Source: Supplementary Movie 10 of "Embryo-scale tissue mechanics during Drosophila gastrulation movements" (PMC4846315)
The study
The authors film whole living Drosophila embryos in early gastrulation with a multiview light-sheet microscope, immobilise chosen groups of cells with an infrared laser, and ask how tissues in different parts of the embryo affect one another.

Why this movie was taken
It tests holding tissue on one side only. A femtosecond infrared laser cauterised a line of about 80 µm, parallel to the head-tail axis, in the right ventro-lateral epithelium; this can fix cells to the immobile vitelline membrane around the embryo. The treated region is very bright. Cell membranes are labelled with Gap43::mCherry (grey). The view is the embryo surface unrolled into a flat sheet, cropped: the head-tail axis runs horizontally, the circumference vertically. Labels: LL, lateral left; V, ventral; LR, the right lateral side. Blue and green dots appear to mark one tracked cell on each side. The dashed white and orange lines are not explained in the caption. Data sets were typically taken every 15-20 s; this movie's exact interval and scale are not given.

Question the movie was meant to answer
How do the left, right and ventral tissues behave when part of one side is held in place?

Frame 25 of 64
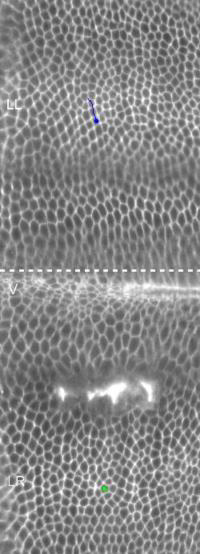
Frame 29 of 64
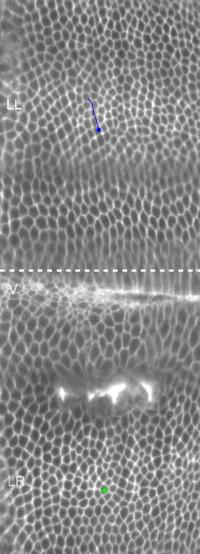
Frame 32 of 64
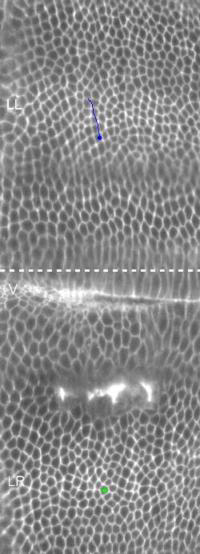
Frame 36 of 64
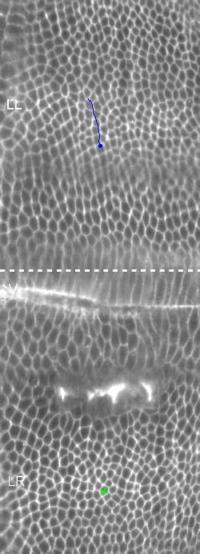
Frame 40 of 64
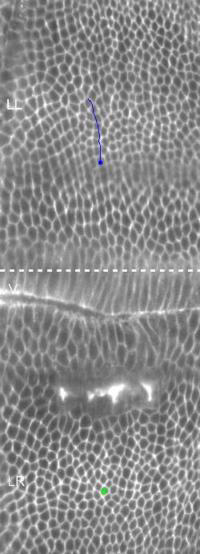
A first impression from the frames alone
The cleft opens at the free-side edge of the crowded apices, so the fold is lopsided within the mesoderm. From about frame 28 the cleft is bordered on the free side by a sharp bright lip that meets long ectodermal cells almost directly, while a band of small mesoderm-like apices stays on the treated side until about frames 36-40. A symmetric furrow should leave similar amounts of small-apex tissue on both sides. The tether may therefore move the fold within the mesoderm, so that different cells form its deepest part, as well as moving the whole furrow sideways. The asymmetry is visible; cell identity and depth are inferred, because no fate marker or cross-section is shown.

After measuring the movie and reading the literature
Pinned furrow looks lopsided but starts near centre
In one fly embryo pinned on one side, the mesoderm fold looks lopsided from the surface, but a matching cross-section movie shows its first dent near the middle of the band of constricted cells, not at its free-side edge.

What could not be tested comes first. No mesoderm marker is present, no full-size unpinned section was opened, and the surface and section evidence probably come from the same single pinned embryo. Claims below concern that embryo.

With the right ventro-lateral tissue pinned, only the left ectoderm advances. The first reader saw a bright lip on the free side, a lingering band of small apices on the pinned side, and inferred that the fold had moved within the mesoderm.

The surface appearance is real. The free-side lip is 20-37 grey levels brighter at frames 25-29, then the difference disappears and reverses. The unpinned embryo lacks this bias at opening, though one projection reaches +44 later. A treated-side ridge persists to about frame 36 opposite the strip, and to about 39-41 toward the head. Cells opposite the strip are little stretched, but unpinned sides are unequal too.

The claimed position at the free-side edge fails in section. In Movie 11 the deepest point lies within 1.0 degree, about 1.4 micrometres, of the centre of the constricted pack in 8 of 8 frames from 27 to 34, and within 1.8 degrees at a second threshold; a third threshold failed before frame 30. Constricted membranes lie on both sides. A rougher estimate had given a 2-4 degree free-ward offset.

Surface counts are equivocal. Treated-side small apices exceed free-side ones in 16 of 18 settings at frames 16 and 20, which favours the first reader; all 9 settings at frame 12 reverse this, but there the free edge is spoiled by the dashed line. The one unpinned embryo is unequal in 27 of 27 settings, with a similar or larger share on one side. Counts therefore cannot show a tether effect. By-eye tracing in the section kymographs is likewise ambiguous about which cells become deepest.

The best account is a furrow that starts near the centre of its constricted cells and is then dragged and tilted toward the pinned side. The steep free wall and sloping treated wall are seen; that their viewing angle produces the bright lip and lingering band is an inference.

The source already reports the displaced midline, plots lopsided kymographs in two mirror-image embryos, shows the slanted furrow and models it. It does not locate the first dent within the constricted band. What remains is a small, one-embryo check, and its answer is that the start looks ordinary. A shift relative to the unmarked mesoderm limits is not excluded. The literature search covered open papers only.

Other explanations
(1) A tether-induced shift of the fold within the mesoderm: for, 16 of 18 settings at frames 16 and 20 and the rough section offset; against, 8 of 8 section frames, 9 of 9 reversed settings at frame 12, and 27 of 27 unequal settings in the unpinned embryo. About 10%; not excluded, because total mesoderm limits are unmarked. (2) Ordinary embryo asymmetry: the unpinned embryo is also unequal in counts and stretch, and the paper notes off-centre wild-type furrows; but the unstretched cells lie opposite the strip and the mirror embryo's kymograph agrees. About 7% as sole cause. (3) Strip glare, bleaching or illumination: glare should brighten the treated side, and the bias reverses with time. About 3%.

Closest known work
Nearest is the source, PMC4846315 (opened): same experiment, displaced midline, tilted furrow in section and model. Left as new: only the measurement that the first dent is near the centre of the constricted pack, in one embryo. PMC9187723 (opened, keyword passages): two ventral fixed points placed asymmetrically along the head-tail axis alter midline flattening; not a one-sided lateral tether. PMC9081377 (opened, keyword passages): discusses the source's anchoring result and laser-disrupts ectoderm; no one-sided tether in the passages read. PMC5693868, PMC8896829 and PMC7005178 were seen in search only.

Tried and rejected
Checks returned no output; replaced by Lucas-Kanade flow and a lighter script. The a check pack centroid used a window including the tick at 0 deg and other membranes; a check redid it at 3-24 deg relative to the deformed surface. My first draft said an initial offset closes by 10 min; withdrawn. Its control range was too narrow; now 11-33 vs 24-52 (frames 50 and 53). Anisotropy at y 273-289 was discarded because it includes the dashed line and lip. The anterior cleft was judged by ridges and eye.

